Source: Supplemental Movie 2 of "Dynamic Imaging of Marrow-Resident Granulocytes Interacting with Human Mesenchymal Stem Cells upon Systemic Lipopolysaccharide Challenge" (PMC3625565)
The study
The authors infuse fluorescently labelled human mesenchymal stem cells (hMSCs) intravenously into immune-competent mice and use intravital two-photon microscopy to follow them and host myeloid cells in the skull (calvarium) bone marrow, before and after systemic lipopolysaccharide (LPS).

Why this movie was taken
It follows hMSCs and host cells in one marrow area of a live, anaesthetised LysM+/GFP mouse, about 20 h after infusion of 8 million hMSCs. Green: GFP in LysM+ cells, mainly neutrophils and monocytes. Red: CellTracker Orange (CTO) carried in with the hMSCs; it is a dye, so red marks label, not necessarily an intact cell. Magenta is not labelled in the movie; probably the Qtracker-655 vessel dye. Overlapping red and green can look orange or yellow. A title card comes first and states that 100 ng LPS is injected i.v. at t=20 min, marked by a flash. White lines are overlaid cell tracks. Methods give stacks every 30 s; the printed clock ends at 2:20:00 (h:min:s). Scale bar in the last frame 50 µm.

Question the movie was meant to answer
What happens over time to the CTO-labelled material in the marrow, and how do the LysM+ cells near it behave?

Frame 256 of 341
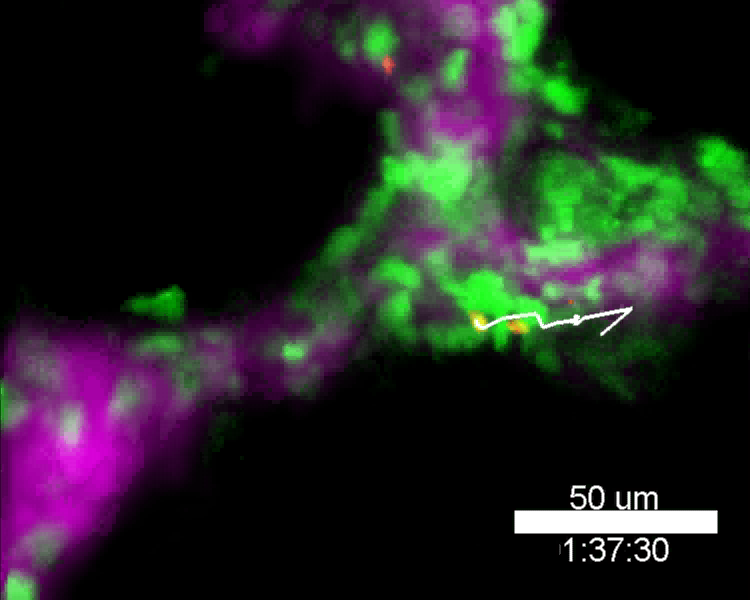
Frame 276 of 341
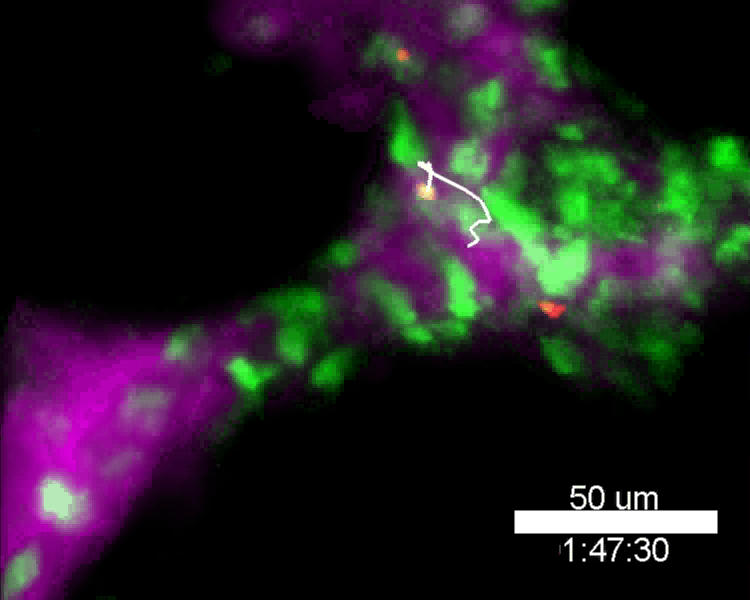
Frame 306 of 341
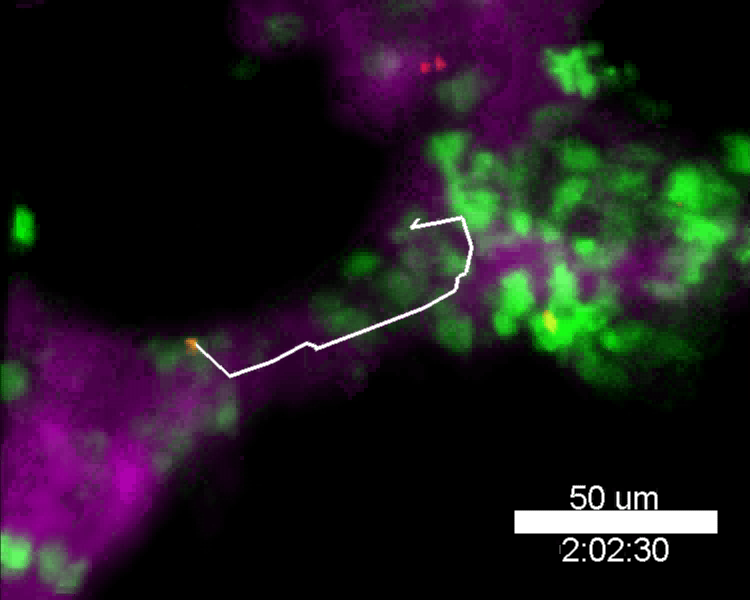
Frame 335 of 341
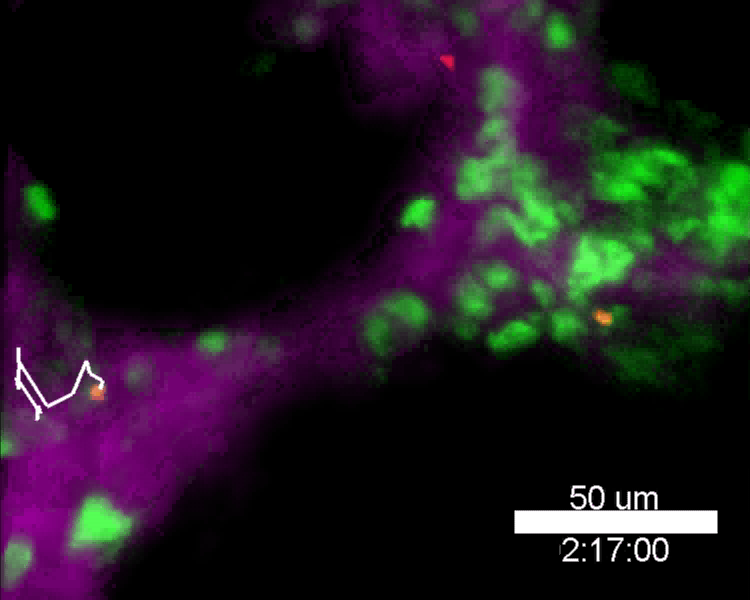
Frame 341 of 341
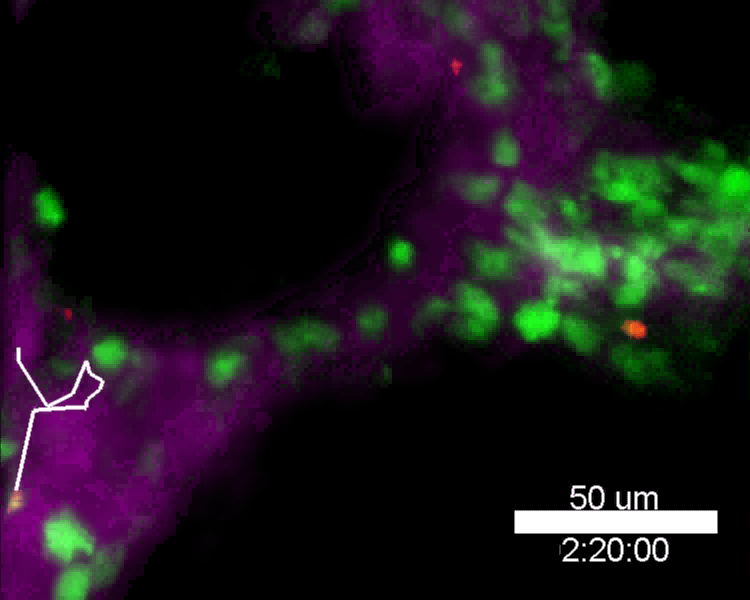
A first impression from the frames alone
HMSC-derived label travels along the vessel in bursts and turns back, apparently carried by a crawling host cell. Seen: after zigzagging near the junction, the CTO piece covers nearly 70 µm of the narrow arm between 1:57:30 and 2:02:30. It then hesitates, crosses the wider vessel, doubles back and goes out again, often with GFP at or beside it. Known: patrolling monocytes crawl at comparable speeds in other microvessels. Inference: a LysM+ phagocyte may redistribute hMSC material between marrow regions, so CTO found far from its first lodging site need not mean that an hMSC migrated. GFP is sometimes faint and CTO is lost in some stacks, so the track may join different pieces.

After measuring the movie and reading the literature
A host cell carries stem-cell debris down a vessel
In mouse skull marrow, one piece of dye from an infused human stem cell moves along a blood vessel in fits and starts, most likely with a crawling host immune cell during its first long run, and the paper already reports and draws this journey.

About twenty hours after human mesenchymal stem cells were infused, one labelled cell in this marrow area breaks into pieces. The reader asked whether one piece later travels along the vessel inside a host cell. What could not be tested comes first: whether the piece is inside a cell, which cell type carries it, and whether it is one piece throughout. These need unprojected stacks and lineage or human-specific markers, and the label is missing in 12 of 51 frames.

The piece does travel, as one track in one movie. Detecting the red label afresh, I find a net 68 µm along the narrow arm between 1:57:30 and 2:02:30. The motion is uneven: about 19 to 31 µm/min, then almost still for a minute and a half, then 20 to 24 µm/min. Later the label crosses the wide vessel, comes back some 21 µm and leaves again. Drift is far too small to explain this.

In the arm a host cell very probably carries it. A green body lies within 4 µm in 11 of 11 frames from 297 to 307, after label and overlay pixels are excluded, and the green-only view shows it. After frame 314 this strict test finds one in only 6 of 22 frames, close to chance. Looser tests still favour green at the piece: brighter than the same place at other times in 30 of 33 frames, and green at the red pixels about four times that of a near-stationary red particle. A dim carrier would fit, but so would a different piece picked up after the gap.

The cell type is open. Patrolling monocytes move at 10 to 16 µm/min with U-turns and collect particles. The median here, 12 µm/min, agrees; the bursts are faster, and neutrophils crawl too. Redistribution of stem-cell material between marrow regions is not shown by one track of about 120 µm net. In the other movie, three large red objects stay within about 21 µm for three hours and no small piece travels.

The source paper already reports the event. Its text says that a CTO+ GFP+ cell migrated from the cluster into the blood vessel, and that dim GFP may mean a monocyte. Figure 4c prints this very track, with the long run and the double-back, and the legend describes the fast traverse. The Results warn that label may mark phagocytes with debris. Only step speeds and track weaknesses are unreported. The observation is real, the explanation likely for the first run, and the finding is not new.

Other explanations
1) Free debris in blood: against, stops, reversals and tens of µm/min, far below expected flow (established knowledge); GFP beside it 11/11 in the arm; 0.05. 2) Track joins two or more CTO pieces or cells at gaps 308-313 or 325-330: cannot be excluded; for, 12 of 51 frames missing and the drop in GFP co-location after the gap; against, one candidate in almost all detected frames (more than one in 312 and 341 only); 0.35 for the whole track, 0.05 for 297-307. 3) Living hMSC migrates: against, the piece is only 2-5 µm wide (33-361 px), no human nuclear marker to test; 0.03. 4) Bleed-through or chance overlap makes the GFP: against in the arm (11/11, control particle 29.5 vs 123); for the later part chance is not excluded (6/22); about 0.07 early, 0.25 late. 5) Drift: excluded. 6) Carrier unlabelled or GFP-dim late in the track: compatible, not tested. 7) Cargo outside the cell: 0.2 within the carriage reading.

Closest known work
Nearest: PMC3625565 (opened, source): same cell, same track, same reading; lacks step speeds and gap analysis, and nothing else is left as new. PMC3898614 (passages opened): Ly6C-low monocytes crawl at 10-16 µm/min with U-turns and take up microparticles; other organs, no MSC. PMC8485030 (passages opened): review of patrolling speeds (about 9-10 µm/min) and search modes. PMC6763726 (not opened, abstract start): monocytes phagocytose MSC with complement. PMC10433682 (not opened, abstract start): monocyte efferocytosis of MSC.

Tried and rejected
Drift: too small. Bleed-through, using the near-stationary CTO particle: rejected as main cause, though that particle looks green in 5 of 33 frames. Low-threshold search in gaps: fills a few frames only. Time-shift null: supportive, but open to overlay halo, so repeated with a wider margin and a green-dominance rule, which went against GFP carriage after frame 314. A distance test that counted the CTO pixels themselves was circular and dropped. Travelling CTO in Movie 1: none. The frame 340 position in a check is the stationary particle at right and was left out.

